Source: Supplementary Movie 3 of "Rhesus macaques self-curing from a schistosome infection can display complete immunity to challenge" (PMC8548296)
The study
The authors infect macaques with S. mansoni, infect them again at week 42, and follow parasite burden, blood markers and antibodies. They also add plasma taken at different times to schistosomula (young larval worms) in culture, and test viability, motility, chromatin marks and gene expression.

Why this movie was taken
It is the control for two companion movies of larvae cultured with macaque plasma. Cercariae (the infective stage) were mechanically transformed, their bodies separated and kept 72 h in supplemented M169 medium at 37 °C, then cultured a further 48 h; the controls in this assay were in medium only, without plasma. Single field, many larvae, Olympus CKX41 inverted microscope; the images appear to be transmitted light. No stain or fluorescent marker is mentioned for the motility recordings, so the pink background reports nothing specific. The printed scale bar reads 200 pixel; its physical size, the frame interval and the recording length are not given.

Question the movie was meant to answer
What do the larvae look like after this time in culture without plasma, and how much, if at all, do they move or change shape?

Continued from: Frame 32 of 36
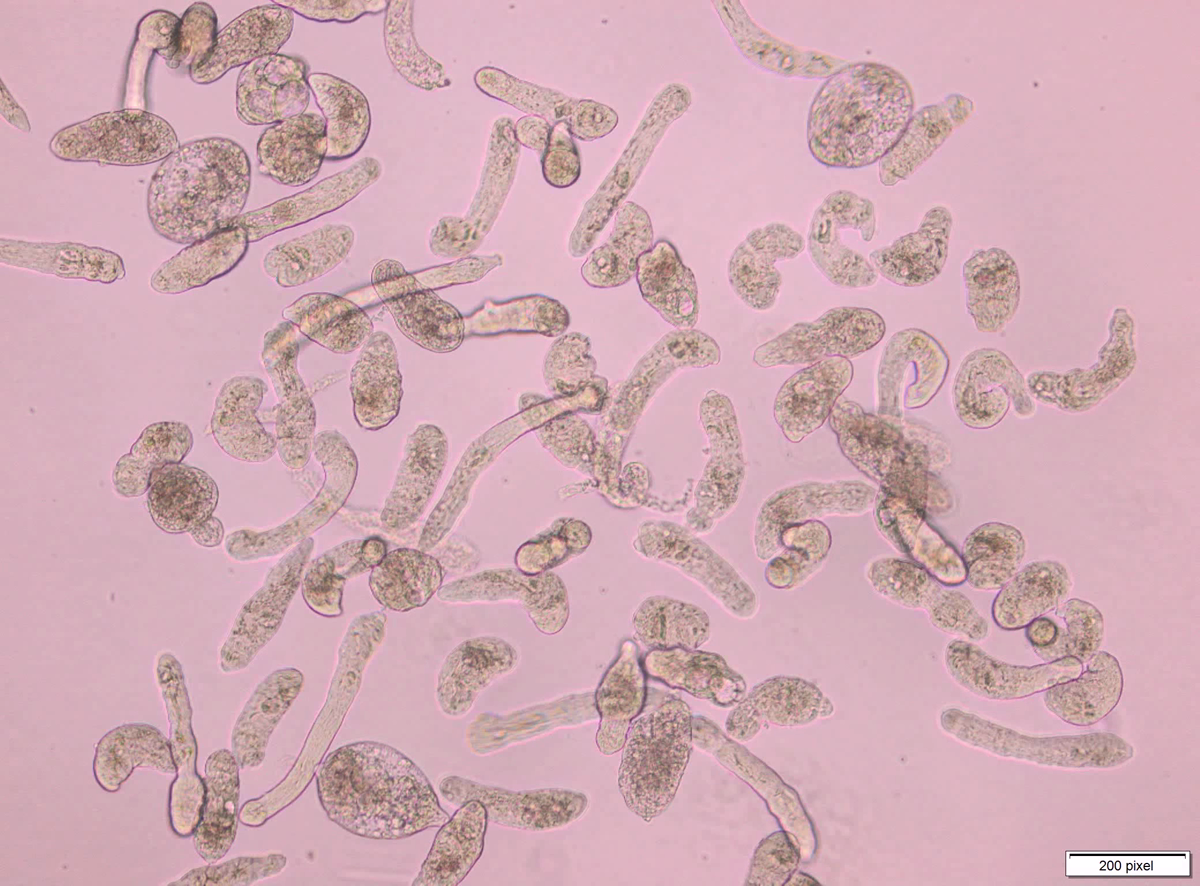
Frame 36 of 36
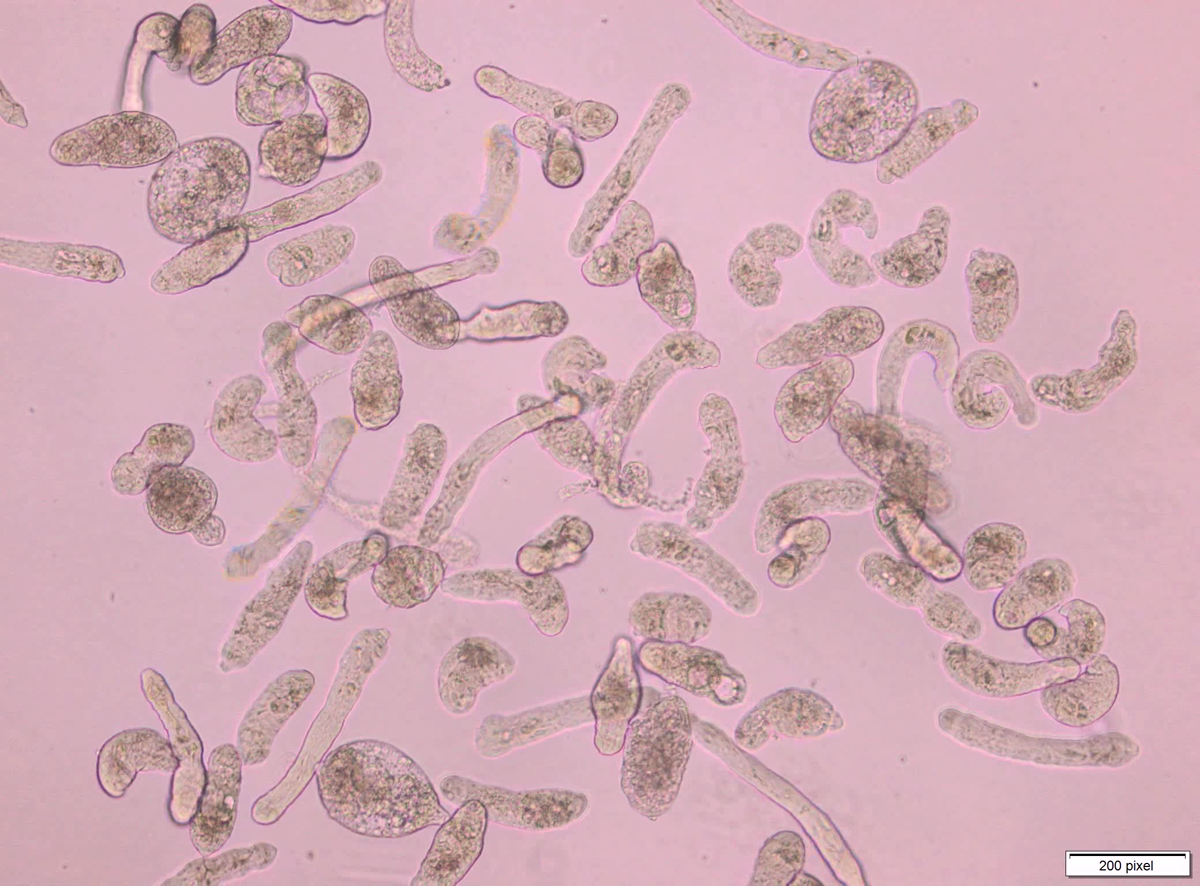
The larvae remain active to the end of the recording, and several now open their bends or extend, probably as contracted muscle relaxes and circular muscle squeezes the body. The long larva left of centre holds its hook at first, then unbends to a nearly straight body; its blurred outline suggests movement or tilt, so its length is uncertain. The bottom larva straightens and stretches progressively toward the field edge. In contrast, the slender lower-left larva keeps the bulb at its lower end, shortens further and swings its upper part outward, as expected if longitudinal muscle is still engaged and stronger on one side. Above the central-right cluster, a tight hook opens into an arch, and the neighbouring near-ring larva uncurls further.

The swollen bodies again show no clear contraction. Overall, most larvae stay intact and many keep changing shape without plasma, with little net travel. This supplies the motile baseline; the movie alone cannot show a plasma effect, and without a frame interval it gives no movement rate.

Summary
Schistosomula move by setting circular muscle, which thins and lengthens the soft body, against longitudinal muscle, which shortens or bends it. Both layers are known from other work (PMC7749135, PMC9062357); the movie shows only shapes. Without plasma, about five days after transformation, most larvae stayed intact and many kept changing shape from frame 1 to 36. The slender lower-left larva was short at frame 1, about 1.7 times as long at 11, short at 20 and long again at 27, with tilt adding to some of the gain, so its contractions reversed repeatedly. The larva touching the upper-right swollen body stretched by frame 11, retracted by 24 and stretched again by 27. A rod-shaped larva on the right lost about a quarter of its length by frame 32 and widened by about a fifth, as a body of constant volume should. Left of the central cluster, a hooked larva put its tip into the cluster and opened its bend by frame 16, then stretched farther in by 32. The bottom larva lengthened by frame 36. Neighbours were in different phases, so each was probably driven by its own nerves and muscles. Most stayed near their starting places. A few swollen, vacuolated bodies showed no clear contraction.

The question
The movie answers this partly. After culture without plasma, most larvae are translucent, granular and smooth-edged, and range from long rods to ovals, hooks and Cs; frame 1 shows this, and frame 36 shows that it persists. Many lengthen, shorten and bend, clearest at frames 11, 20, 27 and 36, with little net travel and no obvious decline. Some change little, and a minority are swollen. How fast or how often they move is unanswered: no frame interval is given, every fifth step is a jump followed by a repeated image, and tilt alters apparent length. Motility suggests viability in active larvae, but stillness does not prove death. The two companion movies of plasma-cultured larvae contrast strongly: nearly all bodies there are rough-edged and hold one posture throughout, apart from one clearly bending larva and a few slight movers in the week 62 movie and one at the field edge in the week 16 movie. That fits a loss of motility in plasma, but it is one field per condition and the timing of the movies may differ.

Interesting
First, the large vacuolated bodies keep their size, outline and internal pattern from frame 1 to 36 while larvae touching them move; the coarse one in the lower-central cluster is turned by almost 30 degrees and shifted without deforming, as if carried passively. They may have lost volume control through tegument damage. I am confident of the inactivity here, but unsure of the cause or whether they are dead. Longer recording, propidium iodide and osmotic challenge would test this.

Second, several larvae extend or swing one end while holding the other nearly still, yet gain little ground (frames 11–36). The long larva lying across its neighbours at upper left changes its knobbed end into a taper at frame 11, back to a knob, and into a taper again at 32. They may be probing without enough traction to crawl. I am moderately sure of the pattern, not of attachment. Filming from the side, or in collagen or narrow channels, would test it.

Third, beaded strands lie among the central larvae from frame 1, and one lower-central larva shows clear beads at its edge, more plainly once it turns at frame 12, yet stays active. These could be shed tegument, secretions or debris; confidence is low, the beads may have been present throughout, and a shared origin is unproven. Membrane labelling before filming, followed by electron microscopy, could distinguish them.

